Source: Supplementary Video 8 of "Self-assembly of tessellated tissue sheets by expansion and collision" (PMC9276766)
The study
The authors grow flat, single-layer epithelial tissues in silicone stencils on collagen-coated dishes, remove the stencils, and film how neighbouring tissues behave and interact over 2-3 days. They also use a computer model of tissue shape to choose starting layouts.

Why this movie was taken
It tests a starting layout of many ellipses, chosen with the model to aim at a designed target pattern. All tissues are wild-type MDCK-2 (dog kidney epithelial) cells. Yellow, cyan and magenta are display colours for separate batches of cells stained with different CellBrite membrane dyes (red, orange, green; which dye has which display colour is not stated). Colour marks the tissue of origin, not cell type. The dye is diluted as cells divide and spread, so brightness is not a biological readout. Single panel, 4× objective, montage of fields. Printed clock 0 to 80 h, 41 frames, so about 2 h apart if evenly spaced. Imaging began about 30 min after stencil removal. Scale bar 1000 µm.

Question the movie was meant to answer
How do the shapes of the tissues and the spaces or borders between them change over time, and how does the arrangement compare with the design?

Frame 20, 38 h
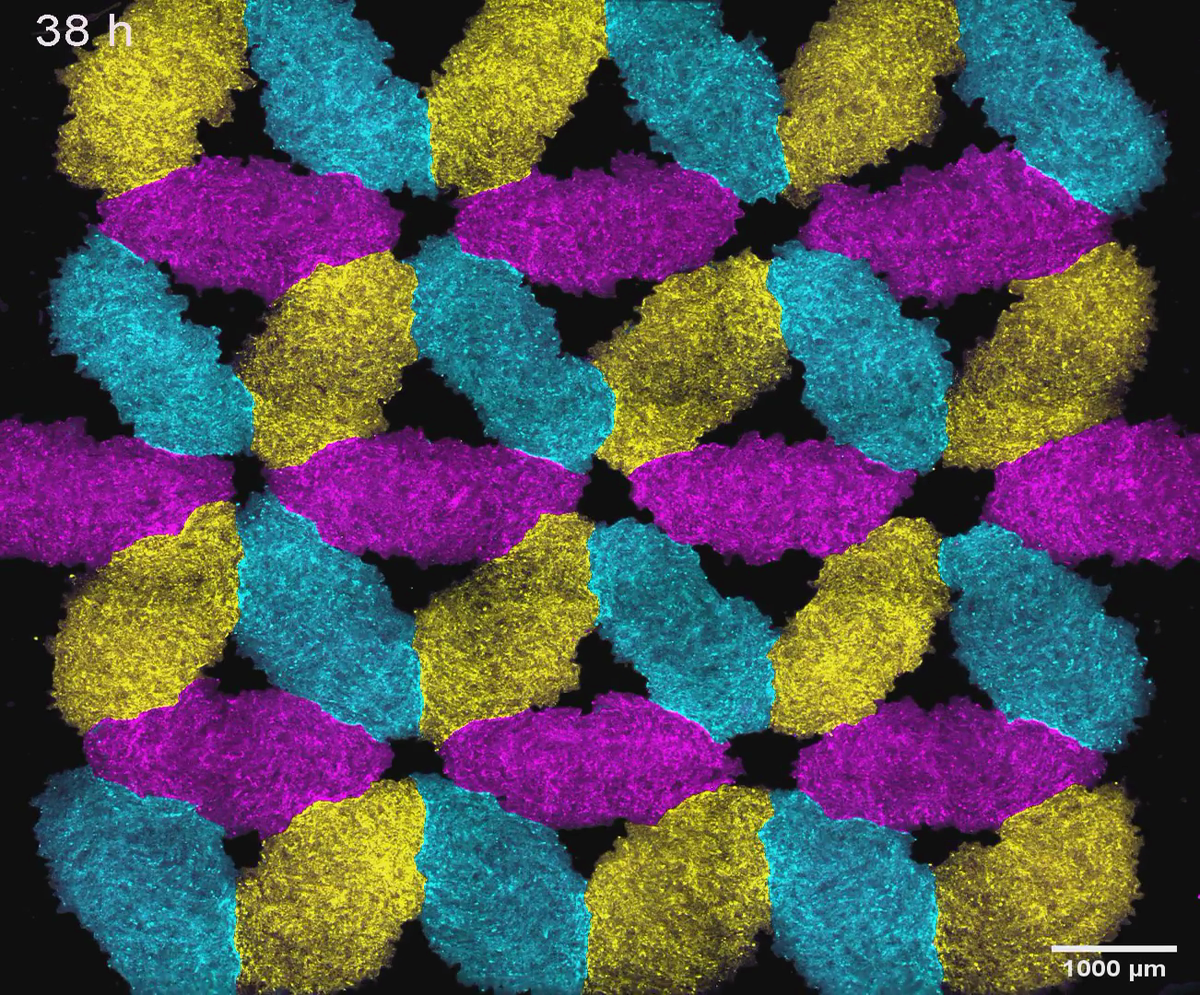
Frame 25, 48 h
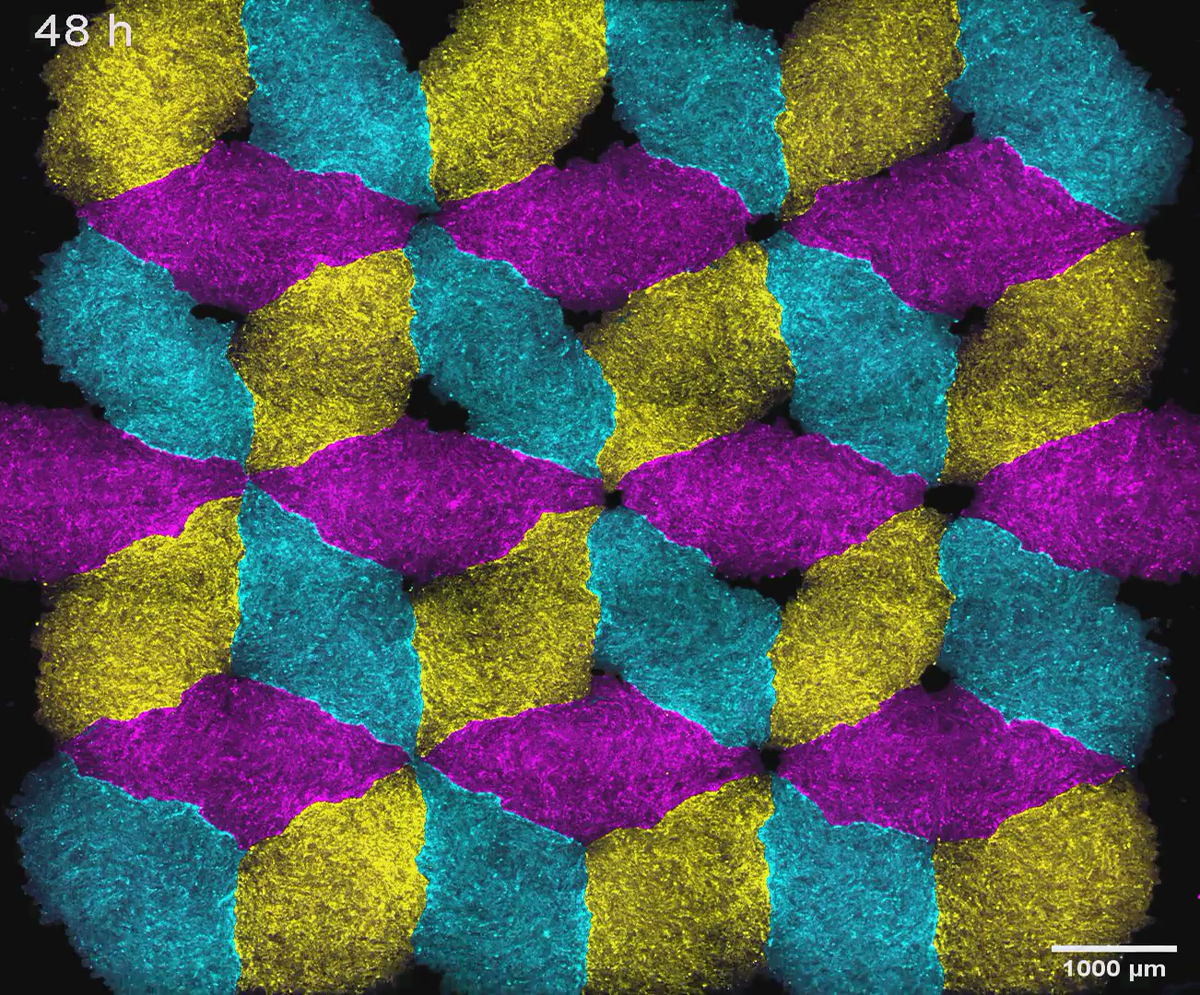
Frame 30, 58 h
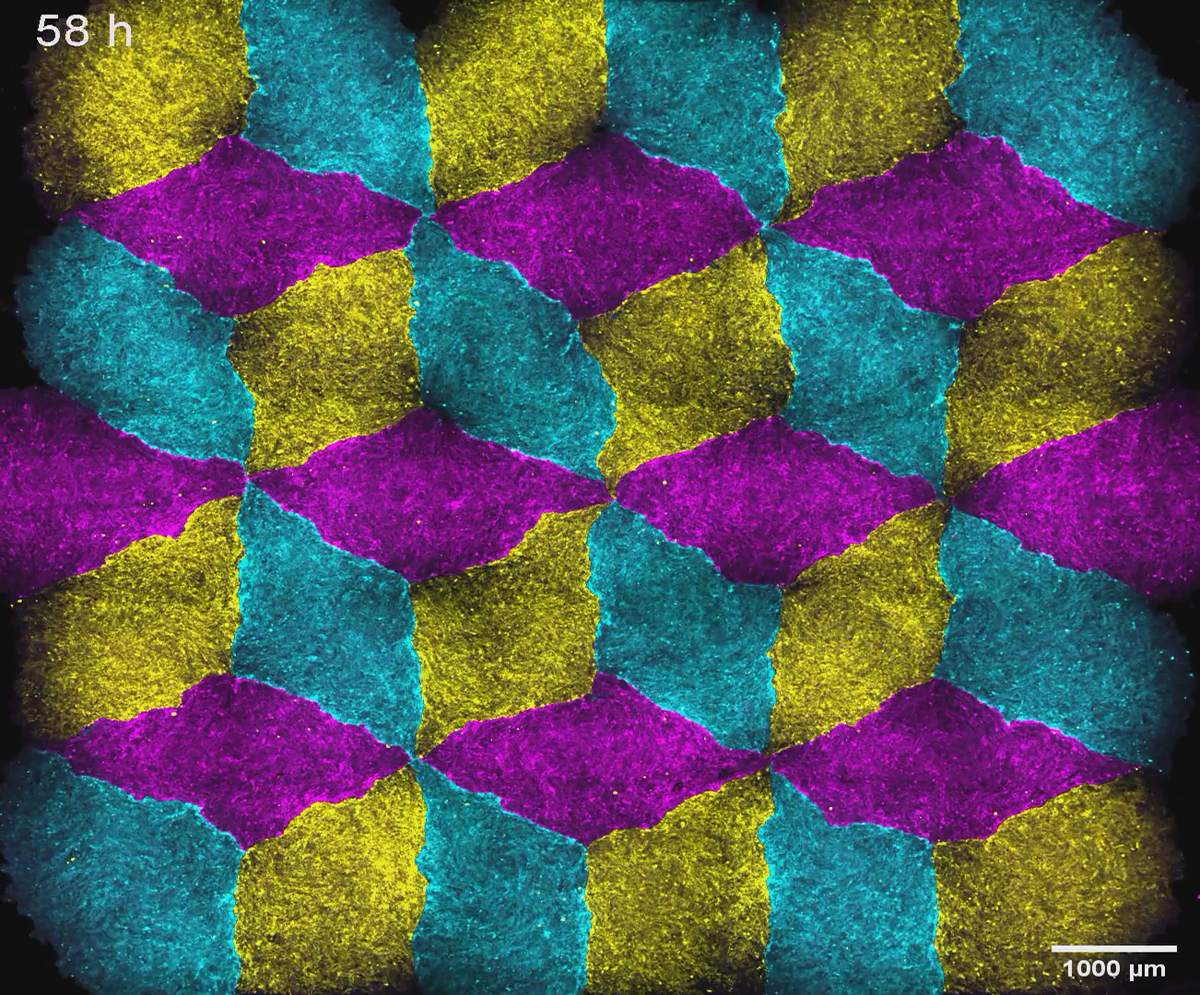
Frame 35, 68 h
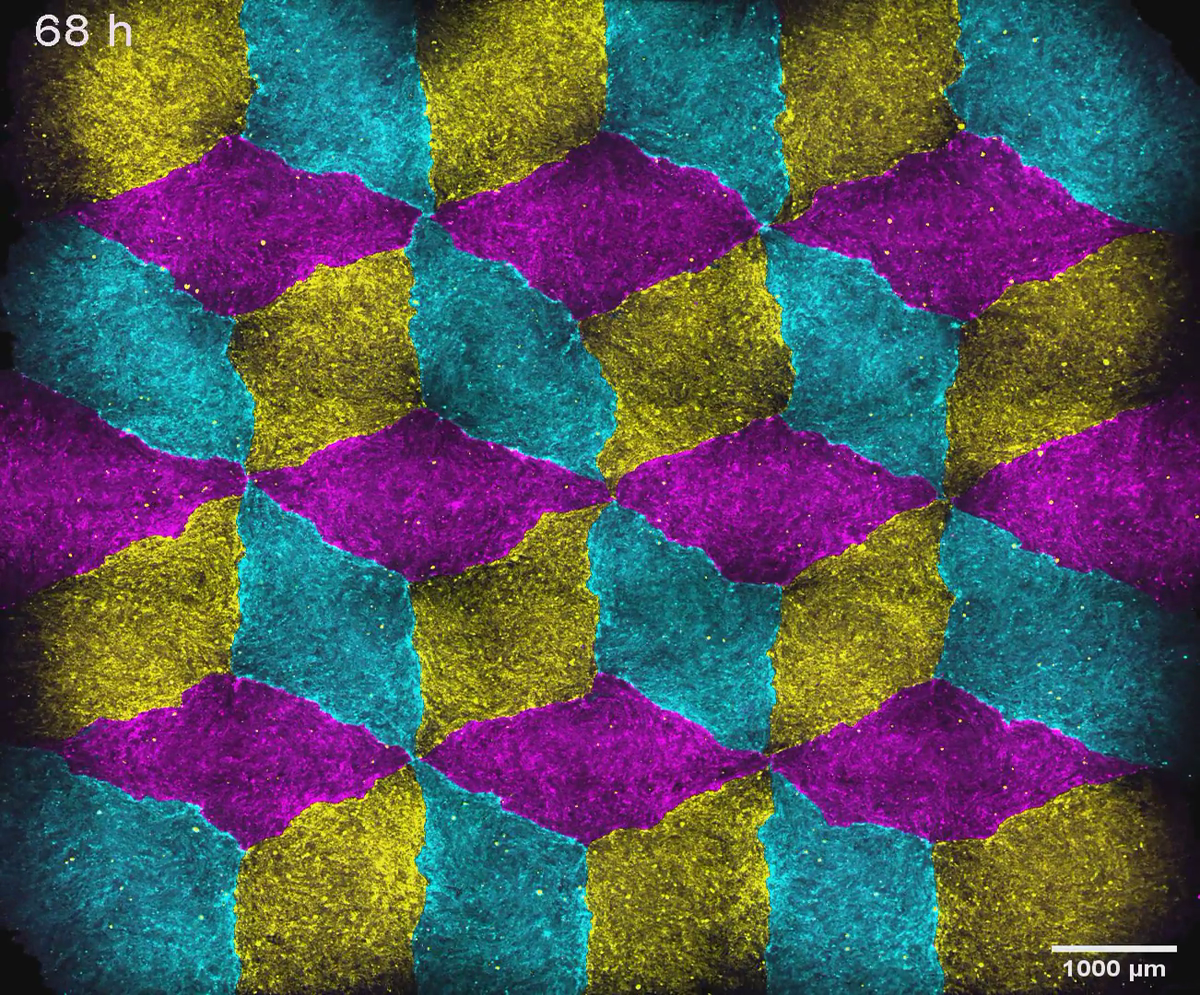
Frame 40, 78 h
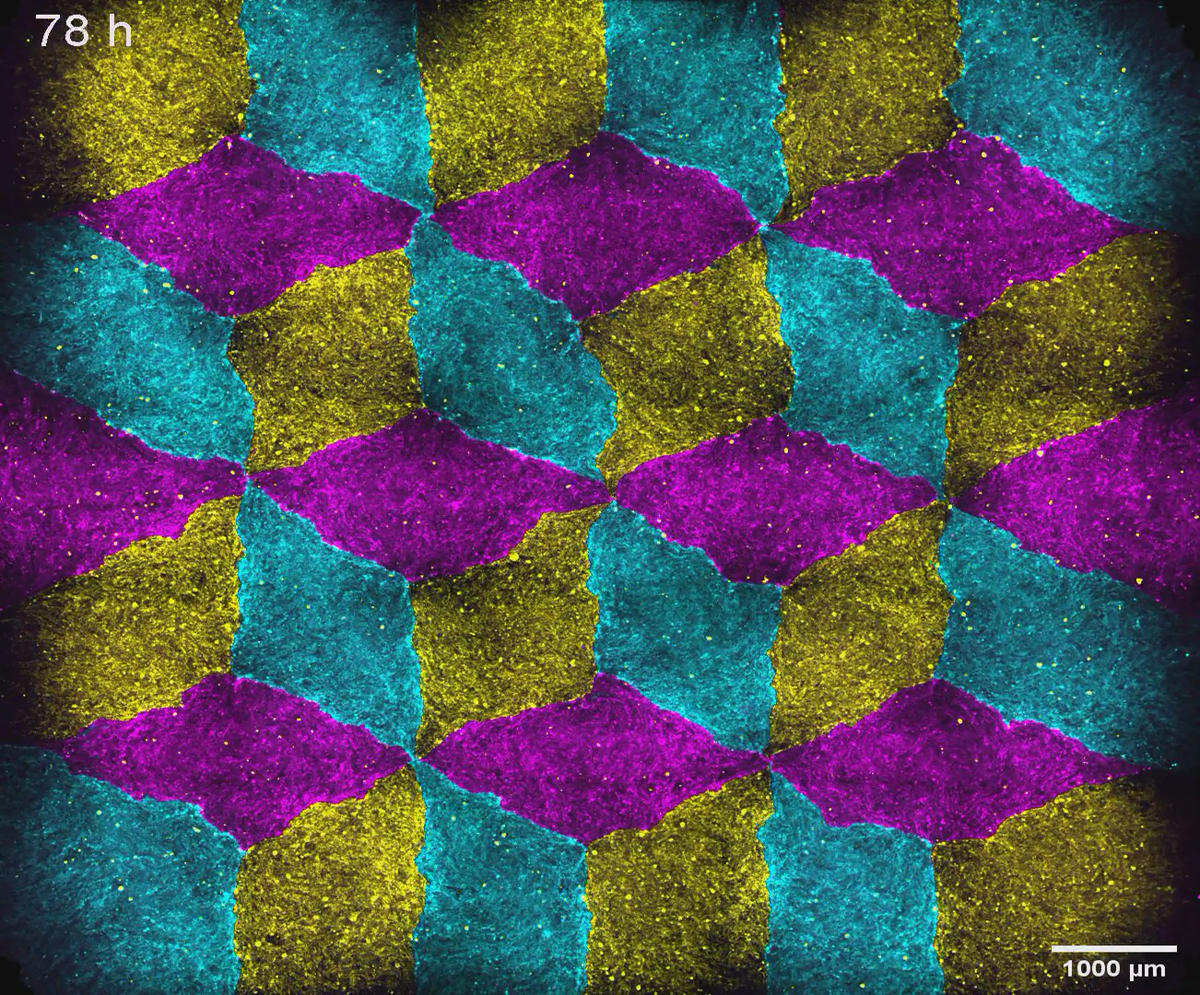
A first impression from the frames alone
A narrow bright seam forms along borders after contact, where free margins had been dim. Seen: free margins are dim at 20-28 h, but from about 32-36 h many borders carry a thin bright line that persists to 80 h. Against the horizontal batch the line looks paler than either tissue, as if two dye signals coincide. It appears soon after contact and is confined to borders, so global dye dilution does not simply explain it. Inference: border cells may become taller and more compacted, neighbouring cells may overlap by part of a cell width, or dye may pass between batches. Overlap would qualify the notes' 'no visible invasion' at cell scale. Blur, additive display or channel misregistration could also produce it.

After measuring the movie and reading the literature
Borders between meeting cell sheets become bright
In one dish of dyed kidney-cell sheets, the dim leading edges were replaced, about 4-6 hours after sheets met, by a narrow strip of brighter dye along most borders; whether the cells there are packed tighter or taller is untested.

What is missing comes first: no available image gives cell height, cell area or raw dye intensity at these borders, so the cause of the bright seam is untested.

The seam itself is there. As sheets spread, their margins dim: by frame 24 the cyan free margin has luma 58 against 89 deeper in, and no free edge in this movie is brighter than its tissue. At borders 0-2 h old there is no peak. At 4-6 h the magenta-cyan border is at 111 against 94 for the brighter tissue, by 14-24 h 124 against 93, and it remains at contacts 26 h old or more. At frame 30 each dye was over 5% brighter beside the border on 95 of 112 sides of 56 border pieces; a peak above both tissues was seen on 44 of 56, including 18 of 18 magenta-cyan pieces. The yellow side of yellow-cyan borders rose on only 11 of 20. All pieces come from one dish.

The first reader wondered whether two dyes coincide. Mostly not: each dye rises on its own side, by about 12-25% on average, within about 50 µm. The pale mixed line is about two pixels wide.

Simple artefacts do not reproduce it. Blurred abutting edges and channel competition give no rise, and crisp frame-1 edges show no sharpening halo from 3 px. Bleed-through could contribute, since excess correlates with neighbour brightness in some pairs, and local-contrast processing was not simulated.

The other movies help less than I first wrote. Video 10 rises modestly. Video 2 rises late and only back to interior level. Video 9's different-dye rise is no larger than the overshoot at its own first-frame edge. In Video 11, at 10x, 7 of 10 sides have a brighter strip about 15 µm from the border, but none on the last frame. Same-dye contacts in Video 9 carry a ridge, 176 against 153, which colour separation cannot create; yet it is already present at 0-3 h, and the method's positive control failed.

The best reading is that leading cells compact, heighten or pile up after meeting, at about 45%, with display processing the main rival.

The source paper reports sharp borders, dim edges and coarse-scale density increase (Fig. 2f). Its Fig. 3d redraws this experiment in segmented colour and hides the seam. It is the only paper I opened; abstract-level searches found no description of the strip. Raw channels, cell areas from the phase images, and confocal height at same-dye and different-dye borders would decide it.

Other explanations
1. Display processing as main cause (about 30%): channel competition, local contrast, sharpening. For: Video 8 looks channel-exclusive and its effect is much larger than in the other movies; scale bar rings about 10% at 1 px; Video 9's frame-1 edge overshoots 4-5%. Against: no overshoot at Video 8 free edges in frame 1 and no peak at 0-2 h; winner-take-all simulation on real texture gave at most 1%; blurred abutting edges gave none. Local-contrast equalisation itself was not simulated.
2. Simple recovery of dilution: margins stop thinning and the dim rim is overtaken (about 10%). For: in Videos 2 and 10 the border only returns to interior level. Against: in Video 8 the border exceeds the tissue 65-120 µm in.
3. Partial cell overlap (about 5%). It would extend one dye under the other; foreign-channel values are flat beyond about 3 px.
4. Bleed-through or dye transfer (about 5%). All six side averages rise, but own-side excess correlates with neighbour brightness up to 0.6-0.7 in magenta/yellow and yellow/cyan (and -0.6 elsewhere), so a contribution is not excluded.
5. Debris or extruded cells at the seam (about 4%). Bright round cells lie near the border in Video 11.
6. Channel misregistration (about 1%). Magenta-cyan borders peak with cyan above (126), below (122) and left (118); other orientations and pairs were cut from the output.

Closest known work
PMC9276766 (the source) is the only paper I opened. Same: homotypic MDCK collisions, sharp non-mixing boundary, dim free edges, density increase and compression after collision. What is left as new: a narrow bright strip on both sides of the border, and its timing. Seen in search listings only, not opened: PMC13404738 (growth-driven compressive stress in gap closure, compared with MDCK; no border strip in the abstract opening) and PMC7312920 (crowded lung epithelial cells often grow in height; not a collision). The source's reference 33, on deformation and traction waves after boundaries form, is the nearest mechanical lead; my searches did not find it. My earlier draft named two incomplete paper ids; they were errors and are withdrawn.

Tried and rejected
Blurred abutting edges: no own-dye rise at three blurs. Winner-take-all bias: at most 1%. Sharpening in Video 8: no overshoot at frame-1 tissue edges from 3 px. Fixed channel offset: only magenta-cyan could be checked. Video 9 different-dye borders withdrawn as support, because its own edge control overshoots equally. First same-dye script returned no output and counts for nothing; the lighter one fixed borders at first contact, so its different-dye positive control failed to show the seam and its same-dye ridge is weak evidence. The segmented half of Video 2 shows a border rise of about 3-5%, so some phase texture contributes. Not tested: local-contrast equalisation, colour subsampling, cell-scale density. Literature search covered titles and abstracts only.

